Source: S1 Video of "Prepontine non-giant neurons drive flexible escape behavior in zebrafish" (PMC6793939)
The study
The authors look for neurons involved in escape reactions of larval zebrafish, using ablation, optogenetics, calcium imaging and high-speed video. One candidate is a cluster of prepontine hindbrain neurons labeled by the y293-Gal4 line, on both sides of the brain.

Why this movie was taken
To stimulate that cluster with light and record tail behavior. Four 6-day-old larvae are shown, one per panel, embedded in agarose with the tail cut free behind the swim bladder, lit with infrared and filmed from below (100 or 200 frames per second). Three (f05, f07, f08) are y293 larvae expressing the light-activated channel ChEF; the bottom-right larva, labeled y293;GCaMP6s, is the ChEF-negative control. A digital mirror device aimed 460-nm light at a 50 × 25 µm area over the cluster in one hemisphere; the side is not stated. Pulse length (10 or 100 ms) is printed in each panel; a square at top right marks stimulation. The clock is at bottom right; it may jump between trials (unsure). No scale bar.

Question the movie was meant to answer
What, if anything, does each larva do when the light is delivered, and does the control differ?

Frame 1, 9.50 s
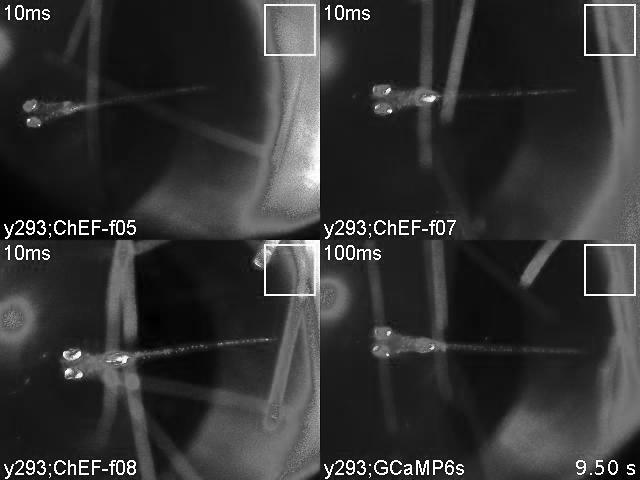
Each larva is a complete escape circuit with its output left free: hindbrain neurons send commands down the spinal cord, where motor neurons contract the trunk muscle on one side to bend the tail. In other work, the giant Mauthner cells trigger the fastest escapes, a C-shaped bend within milliseconds of a stimulus, followed by a counter-bend and swimming. Slower escapes can occur without Mauthner firing, and their premotor neurons are less well known.

The y293 prepontine cluster is a candidate. In f05, f07 and f08, light should open ChEF, a cation channel, and depolarize the ChEF-expressing neurons in the target area, bypassing sensory input. Because only one hemisphere is lit, a cluster that commands turning might bend the tail consistently to one side. The control expresses GCaMP6s, a calcium reporter that passes no current, so it tests whether the larva simply reacts to seeing or sensing the light, here with a longer 100 ms pulse than the 10 ms given to the others.

All four larvae now appear to be at rest: each tail extends straight behind the swim bladder, in line with the trunk, with no C-bend or swimming wave. The stimulus squares are empty outlines, so the light is probably off and this is the baseline, although one frame cannot prove stillness.

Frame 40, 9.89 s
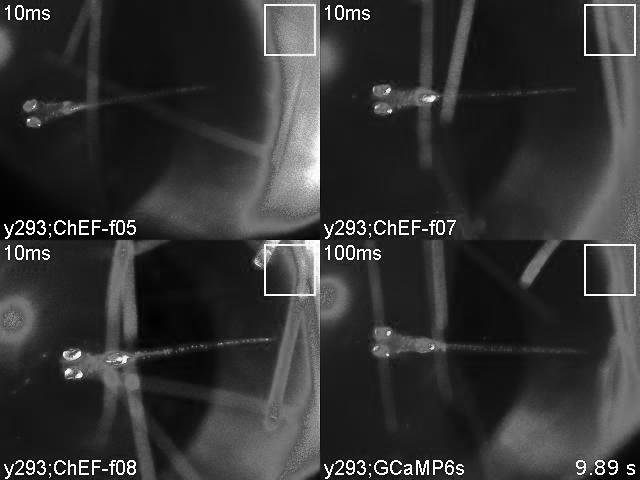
All four larvae stay at rest for about 0.4 s: each tail holds the same straight line behind the swim bladder, with no bend to either side and no swimming wave. The stimulus squares remain empty, so ChEF has probably not been activated and the y293 neurons are receiving no light-driven push. This supports the earlier reading of a quiet baseline, which a single frame could not establish.

Larval zebrafish typically swim in discrete bouts of a few hundred milliseconds or less, separated by pauses, and embedded larvae often pause for longer. The spinal motor circuits are therefore probably between bouts, without enough descending drive to start a movement. The stillness says nothing yet about what the cluster does, but it means that a bend closely following the light would be harder to dismiss as ongoing swimming. A chance spontaneous bout would still be possible, which is why agreement among the three ChEF larvae and the control's response matter.

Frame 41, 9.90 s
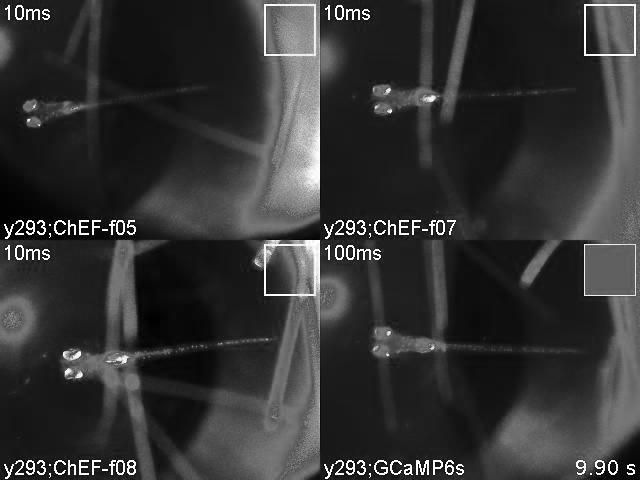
The control larva is now receiving light: its stimulus square has filled, while those of the three ChEF larvae remain empty. The light should excite GCaMP6s without depolarizing the y293 neurons, because this larva has no ChEF to carry a current. Its tail stays straight behind the swim bladder, so the onset of light has not yet visibly recruited its spinal motor circuits.

This is not yet a negative result, because at most about 10 ms have passed. In other work, the fastest Mauthner-driven escapes start within roughly that time, but responses to light that pass through the retina or deep-brain photoreceptors usually take much longer. The control must therefore be followed through its 100 ms pulse and beyond.

The ChEF larvae also hold their tails straight, still at baseline. Since the pulses do not start together, each larva's response must be timed from its own stimulus.

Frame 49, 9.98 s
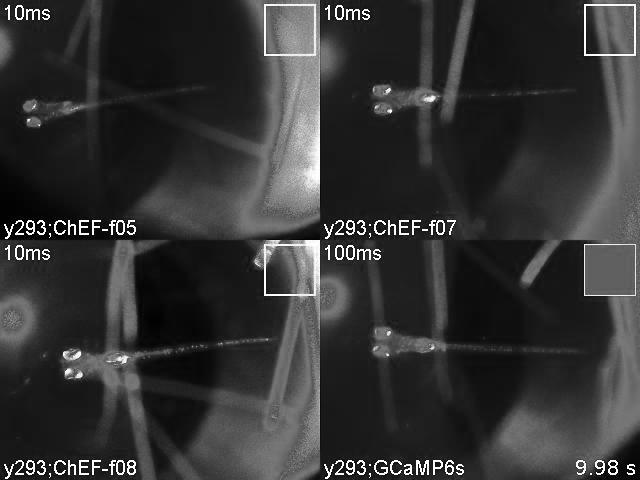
The control larva stays at rest through about 80 ms of continuous light, with its tail straight behind the swim bladder and no bend or swimming wave. This goes well past the roughly 10 ms checked before and covers the time in which both Mauthner-driven escapes and many slower, Mauthner-independent ones begin in other work. The 460-nm light, with any slight heating it causes, has therefore not set off a fast escape in this larva. The exposure is already about eight times as long as the 10 ms pulse planned for the ChEF larvae, which strengthens the comparison if the intensities match.

Responses through the retina or deep-brain photoreceptors can take hundreds of milliseconds, so a later movement is still possible.

The ChEF larvae also keep their tails straight, and their squares remain empty. Their stillness is still baseline and does not show that activating y293 neurons has no effect.

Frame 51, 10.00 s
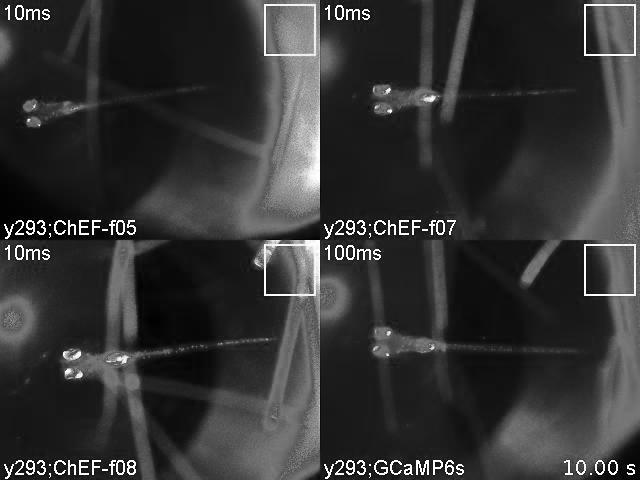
The y293 neurons in the three ChEF larvae have now received their 10 ms pulse: their squares fill at about 9.99 s and are empty by 10.00 s, when the control's 100 ms exposure ends too. ChEF opens within milliseconds, so the targeted neurons have probably depolarized and may already have fired. ChEF also closes more slowly than the light switches off, so the depolarization probably outlasts the pulse.

No command has yet visibly reached the trunk muscle, since all three tails remain straight. Only about 10 ms have passed since light onset, and any signal must still cross synapses to spinal motor neurons and make muscle contract. This stillness argues only against an almost immediate bend; a longer delay would fit a route through further premotor neurons.

The control stayed still through its whole exposure, so light alone did not trigger a fast escape in this larva. A delayed light response remains possible.

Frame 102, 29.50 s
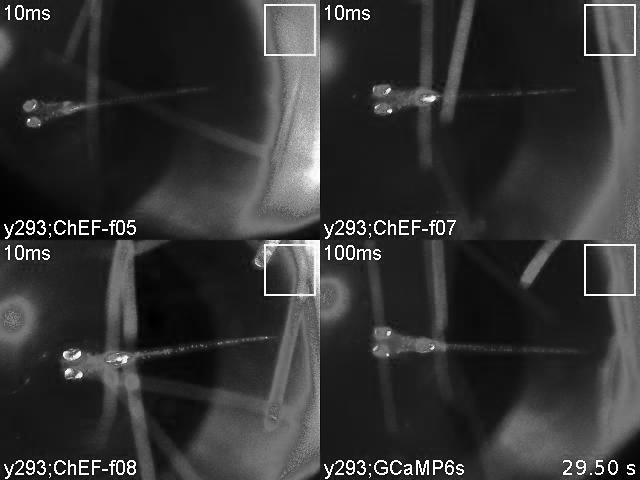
The three ChEF larvae each move after their pulse, while the control stays still, which supports y293 activation recruiting spinal motor circuits. In f05, trunk muscle on one side curls the tail from straight at 10.03 s into a deep C-bend by 10.06 s. The tail then unwinds slowly, with no counter-bend or swimming wave. f07 makes no C-bend: from 10.15 s its tail tip beats to both sides at about 35 Hz until about 10.42 s, a weak swimming bout. f08 starts at 10.32 s and also beats alternately, with its largest excursion at 10.34 s, and is still beating at 10.50 s.

The delays from light onset are about 50, 160 and 330 ms. In other work Mauthner-driven escapes begin within about 13 ms (PMC8272403), so even f05 is late for a direct Mauthner route, and the drive probably passes through slower premotor neurons. Brief whole-field flashes can themselves evoke C-starts after about 183 ms on average (PMC8599482), so for f07 and f08 the control's stillness carries the argument; f08 could also be a chance bout.

Only f05 makes a one-sided turn, so side cannot yet be compared between larvae. By 29.50 s all tails are straight, probably a new baseline.

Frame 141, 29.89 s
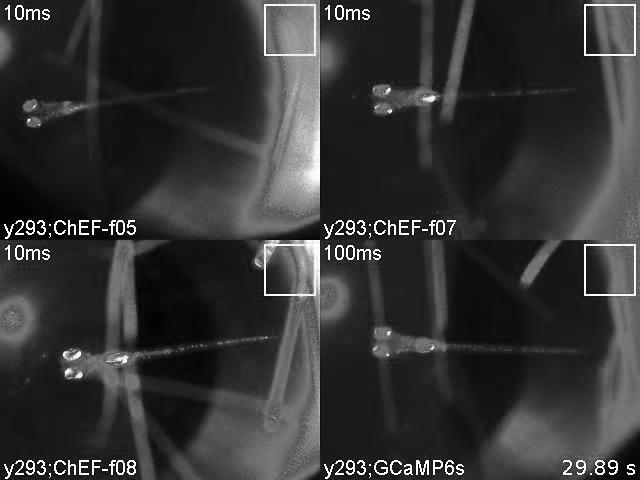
All four larvae stay at rest through about 0.4 s of this second baseline: each tail holds the straight posture seen at 29.50 s, with no bend or swimming wave, and the stimulus squares remain empty. The drive that moved the three ChEF larvae after the first pulse has therefore not left their spinal circuits visibly active about 20 s later. ChEF should have closed long ago, so the y293 neurons have probably returned to their resting potential.

Together with the first baseline, the ChEF larvae have now spent roughly 2.6 larva-seconds unstimulated without a bout, yet all three moved within about 350 ms of the first pulse. This modestly weakens the chance-bout explanation for f08, although the sample is small and spontaneous bouts can be minutes apart or clustered. A second pulse would test whether each larva responds again, and whether it bends to the same side with a similar delay.

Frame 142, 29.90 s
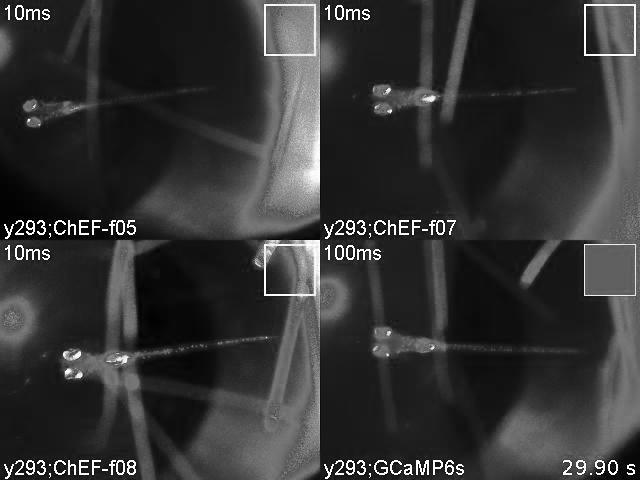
The control larva is being lit for a second time, 20 s after its first exposure, which confirms that a new trial has begun. Its tail stays straight behind the swim bladder as its stimulus square fills, so light onset has again not visibly recruited its spinal motor circuits. At most about 10 ms have passed, too little for a visually driven response and barely enough for the fastest escape.

The repeat asks whether the control's earlier stillness was reliable. A larva can ignore one stimulus by chance or because of its arousal state, and an earlier flash could in principle sensitize or habituate it, although nothing so far shows either.

The three ChEF larvae also remain straight with their squares empty. If the first trial's timing holds, their 10 ms pulses should come about 90 ms from now, so their y293 neurons are probably still at rest.

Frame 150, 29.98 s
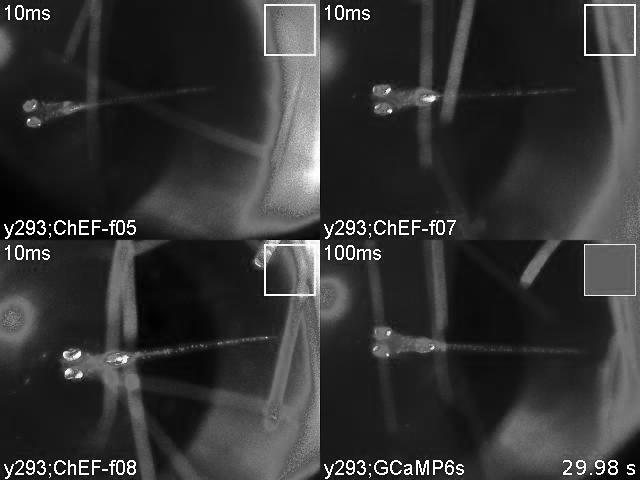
The control larva again stays at rest through about 80 ms of continuous light: its tail remains straight behind the swim bladder, with no bend or swimming wave. Its failure to make a fast response in the first trial has therefore repeated, with no sign that the earlier flash sensitized it. This exposure already exceeds the roughly 50 ms delay of f05's C-bend after its first pulse, but not the 160 and 330 ms delays of f07 and f08, so the control must still be followed for several hundred milliseconds. Both trials also come from one animal, so they show that this larva is consistent, not that all ChEF-negative larvae would ignore the light.

The three ChEF larvae hold their tails straight with their squares still empty. Their spinal circuits are visibly quiet just before the expected pulses, so a bend soon afterward would not be the continuation of a bout already under way.

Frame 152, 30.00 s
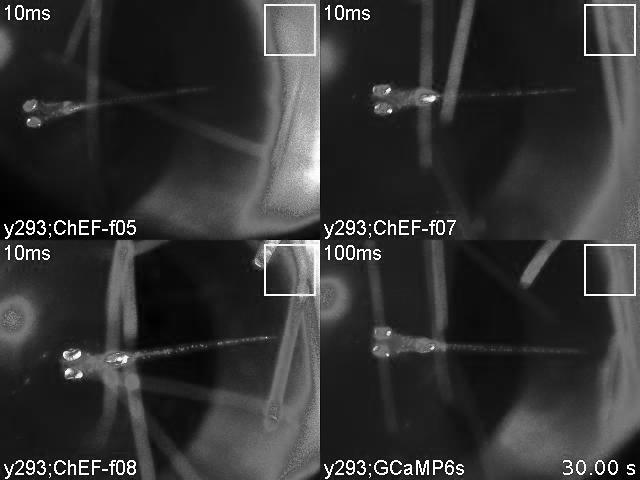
The y293 neurons in the three ChEF larvae have just received their second 10 ms pulse, with the squares filled at 29.99 s and empty again by 30.00 s. ChEF has probably depolarized the targeted neurons as it did 20 s earlier, but all three tails remain straight. As in the first trial, no command has produced visible muscle contraction within about 10 ms of light onset, so this stillness is not yet a failure to respond.

If the same neurons are being lit in each larva, a repeated bend side would suggest that the cluster's downstream connections set direction. A changed delay would more likely reflect the state of the premotor and spinal circuits receiving the drive, or variable recruitment of the cluster itself.

The control's second 100 ms exposure has also ended without movement. This repeats its lack of a fast light response, while a delayed one remains possible.

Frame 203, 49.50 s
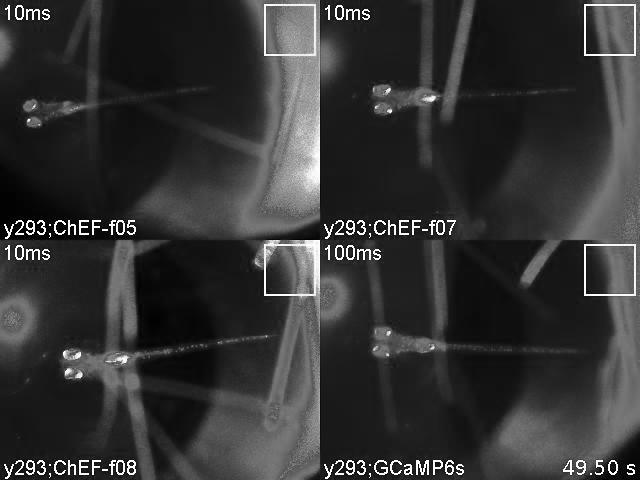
The second pulse recruits the spinal circuits of two of the three ChEF larvae. f07, which only swam weakly before, now makes escape-like bends: it moves at 30.19 s, about 200 ms after light onset, curls deeply to one side at 30.22 s and swings to the other side by 30.24 s. After partly relaxing it repeats the sequence, with a second deep bend at 30.31–30.32 s, a counter-bend at 30.34 s and slow unwinding. Deep bends on alternate sides mean that left and right trunk muscles contract strongly in turn. The first deep bend seen clearly goes to the same body side as f05's in the first trial, though the first movement is blurred.

f08 starts at 30.32 s, about 330 ms after light onset as before, and flicks mainly its tail tip from side to side, a weak swimming bout that continues to 30.50 s. The repeated delay weakens the chance-bout explanation.

f05, the earliest responder before, stays straight throughout. Activating y293 neurons therefore seems to raise the probability of movement rather than force a fixed reflex: the same larva can miss, swim or make deep bends. Downstream premotor circuits probably have a threshold that varies with arousal or recent activity; weaker recruitment of the cluster could also explain f05.

The control stays still, and by 49.50 s all four tails are straight.

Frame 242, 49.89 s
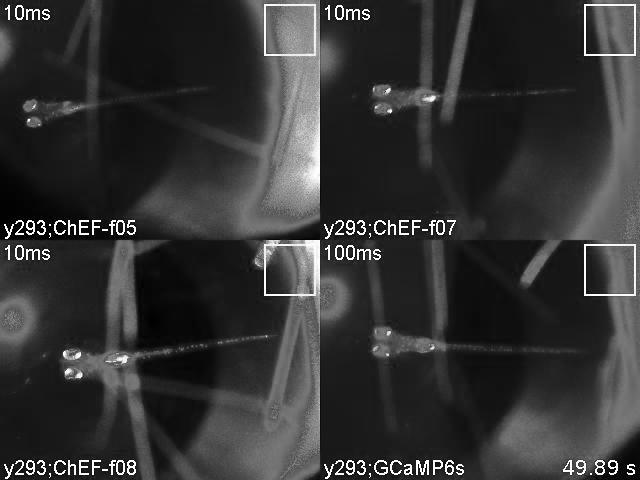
All four larvae rest through about 0.4 s of the third baseline: each tail stays straight behind the swim bladder, and the stimulus squares remain empty. The spinal circuits of f07 and f08, which drove bends after the second pulse, are again visibly quiet about 20 s later, so each larva appears to reset between trials.

This baseline sharpens the comparison within the ChEF larvae. None has moved in nine unstimulated windows of 0.4–0.5 s, whereas five of six pulses were followed by movement within about 350 ms. Chance bouts now explain the responses poorly, although three larvae are few and the seconds between trials are not shown.

f05's posture does not reveal why it missed the second pulse. Its downstream circuits could be less excitable, or fewer y293 neurons could have fired, and both would look like this at rest. A third pulse can show whether that failure was occasional or lasting.

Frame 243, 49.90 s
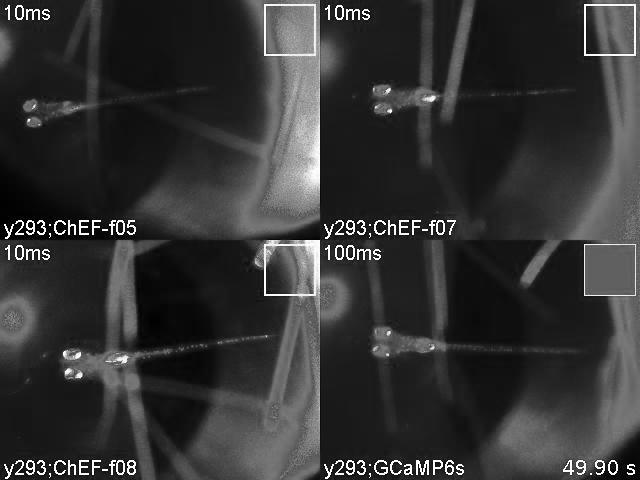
The control larva enters its third light exposure, again 20 s after the last: its stimulus square has filled, and its tail stays straight behind the swim bladder. No more than about 10 ms have passed, so its stillness cannot yet be counted as a third failure to respond. If it lasts through the following half second, a light-evoked movement would look unlikely in this animal, though a response rate of one in several trials could still be missed. The control is also not perfectly matched, because GCaMP6s binds calcium and could slightly alter the y293 neurons that carry it.

The three ChEF larvae are still unlit and straight. If the earlier timing holds, their pulses are about 90 ms away, so any bend before then would be spontaneous. f05 is the one to follow, since it is the only ChEF larva that has both responded and failed.

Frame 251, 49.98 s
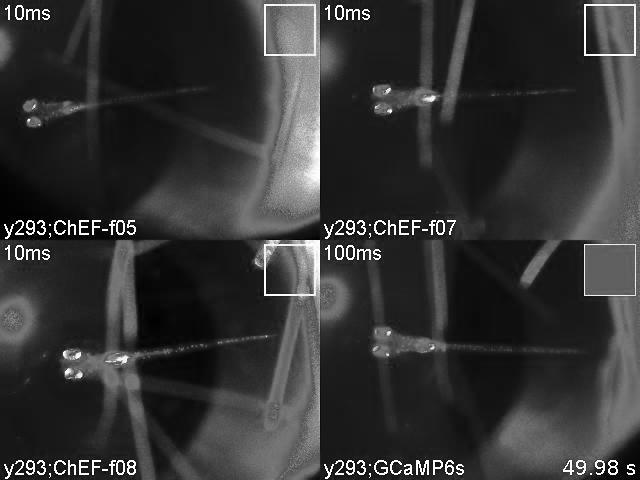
The control larva stays at rest through about 80 ms of its third light exposure: its tail holds straight behind the swim bladder, with no bend or swimming wave. Light on the hindbrain without ChEF has now failed three times to set off a fast escape in this animal, with no sign of sensitization across exposures. Slower light responses still need the next few hundred milliseconds.

The control has not moved in any window shown, so the movie does not demonstrate that its spinal motor circuits can produce a bout. A healthy larva that ignores the light and one that is unusually inactive would look the same here; a touch- or sound-evoked escape would separate them.

f05, f07 and f08 also stay straight, with their squares empty. Their y293 neurons are probably still at rest, and no bout is under way just before the expected third pulse.

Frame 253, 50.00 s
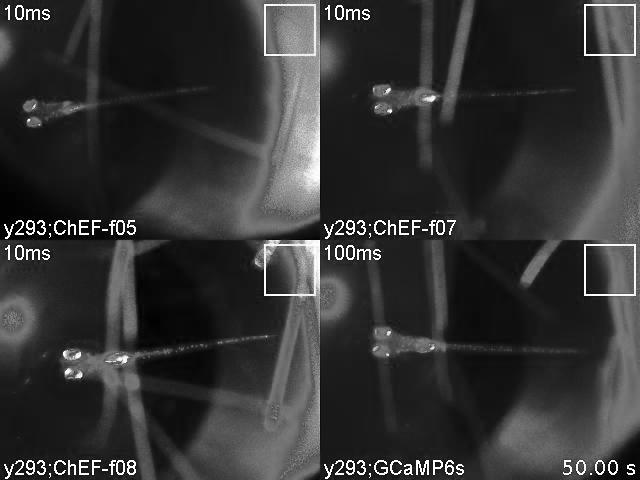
The y293 neurons in f05, f07 and f08 have just received their third 10 ms pulse: their squares fill at 49.99 s and are empty again by 50.00 s. All three tails stay straight, so the trunk muscles have again made no visible contraction within about 10 ms of light onset. Even in f05, the fastest responder so far, the first bend was seen only later than this, so the outcome is still open.

In other work ChEF inactivates less than channelrhodopsin-2 during light, and 20 s of darkness should let most channels recover. If f05 fails again, channel fatigue is therefore not the first explanation; weaker firing of the cluster or less excitable downstream neurons would be more likely. A renewed bend would make its second-trial failure look occasional.

The control's third 100 ms exposure has ended with its tail still straight, leaving only a delayed light response to exclude in this trial.

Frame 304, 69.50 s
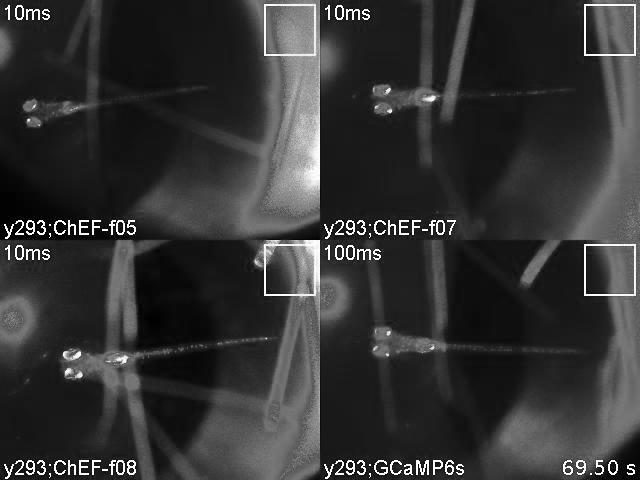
The third pulse again recruits spinal circuits in two of the three ChEF larvae, but a different pair. f08, which only swam weakly before, now makes an escape-like sequence: it starts at 50.18 s, bends to one side at 50.19 s, swings to the other side by 50.20 s and, after a brief return, curls deeply to that second side at 50.23 s before unwinding slowly. The delay is about 190 ms, shorter than the 330 ms of its two swimming bouts. f05 starts at 50.23 s, about 240 ms after light onset, and beats its tail tip to both sides every 30–40 ms through 50.50 s, a weak swimming bout. f07 stays straight throughout. f05's earlier miss was therefore probably occasional.

Seven of nine pulses have now been followed by movement, against none of three in the control, which stays still to 50.50 s. Both delays are too long for a direct Mauthner escape. Shifting responders, delay and vigor fit drive reaching a fluctuating downstream threshold.

f08's first bend goes to the same body side as f05's C-bend after the first pulse and as f07's first clearly seen deep bend after the second; its deeper curl is the counter-movement. Initial turns may therefore share a direction, which would fit a command from one hemisphere if the same side was lit in each larva. By 69.50 s all four rest again.

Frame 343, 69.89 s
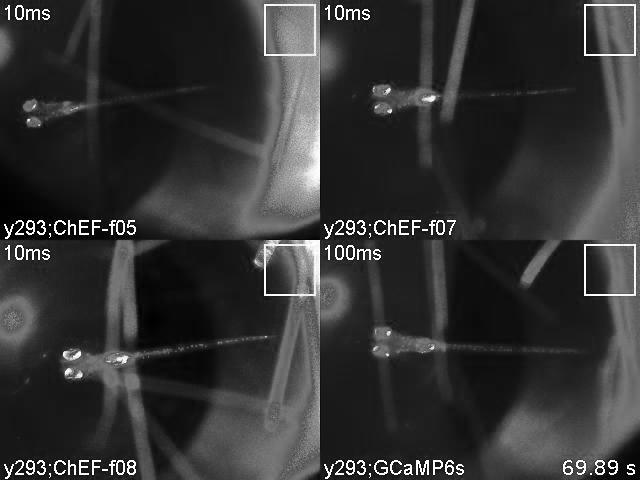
All four larvae stay at rest through about 0.4 s of a fourth baseline: each tail holds its straight posture and the stimulus squares remain empty. The spinal circuits of f05 and f08, recruited by the third pulse, are visibly quiet again about 20 s later. Repeated activation has therefore not left the larvae visibly restless in the periods shown, which fits brief y293 drive triggering short episodes of movement rather than a lasting rise in arousal.

The ChEF larvae have now stayed still in all twelve unstimulated windows, against movement after seven of nine pulses. These windows come from only three animals and are not fully independent, but they make spontaneous swimming a still weaker explanation.

f07 is now the larva to follow, since it missed the third pulse after responding to the first two. Its resting posture cannot show whether its y293 neurons fired too weakly or its downstream circuits stayed below threshold.

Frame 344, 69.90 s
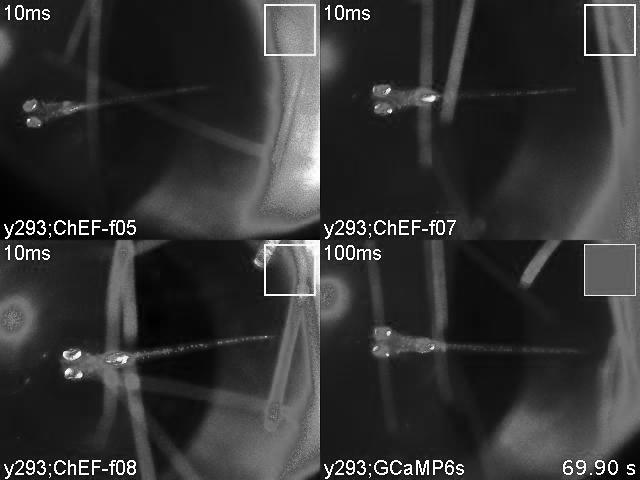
The control larva enters its fourth light exposure, 20 s after the third: its stimulus square has filled, while its tail stays straight behind the swim bladder. At most about 10 ms have passed, so its spinal circuits have had almost no time to respond and this is not yet a fourth failure.

Zebrafish photoreceptors barely detect the infrared used for filming, so scattered 460-nm light could be a conspicuous visual stimulus, especially if the larva is otherwise in darkness. The control therefore tests vision as well as direct effects of light on the hindbrain. If it moved as readily as the ChEF larvae, at about seven in nine pulses, three misses in a row would have only about a 1% chance, although one animal cannot represent all controls.

f05, f07 and f08 remain unlit and straight, so their y293 neurons are probably at rest ahead of the expected pulses in about 90 ms.

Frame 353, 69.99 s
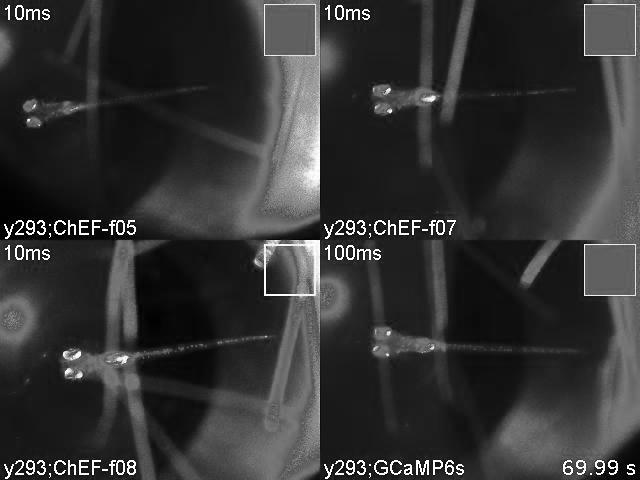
The y293 neurons in f05 and f07 are now receiving their fourth 10 ms pulse: their stimulus squares are filled at 69.99 s and were still empty at 69.98 s. ChEF is probably opening and depolarizing the targeted cells, but both tails stay straight. At most about 10 ms have passed, less than the 50 ms of the shortest delay so far, so neither has yet failed to respond. f07 missed the third pulse, so a bend now would make that miss look occasional, as f05's did.

f08's square is empty now and has been throughout this trial, unlike at the matching point of the earlier ones. Its pulse is therefore late, omitted or simply not marked, so any movement in f08 should be counted as a response only if its own stimulus appears.

The control stays still through about 90 ms of its fourth exposure, so light without ChEF has again triggered no fast escape in this animal. A slower response remains possible.

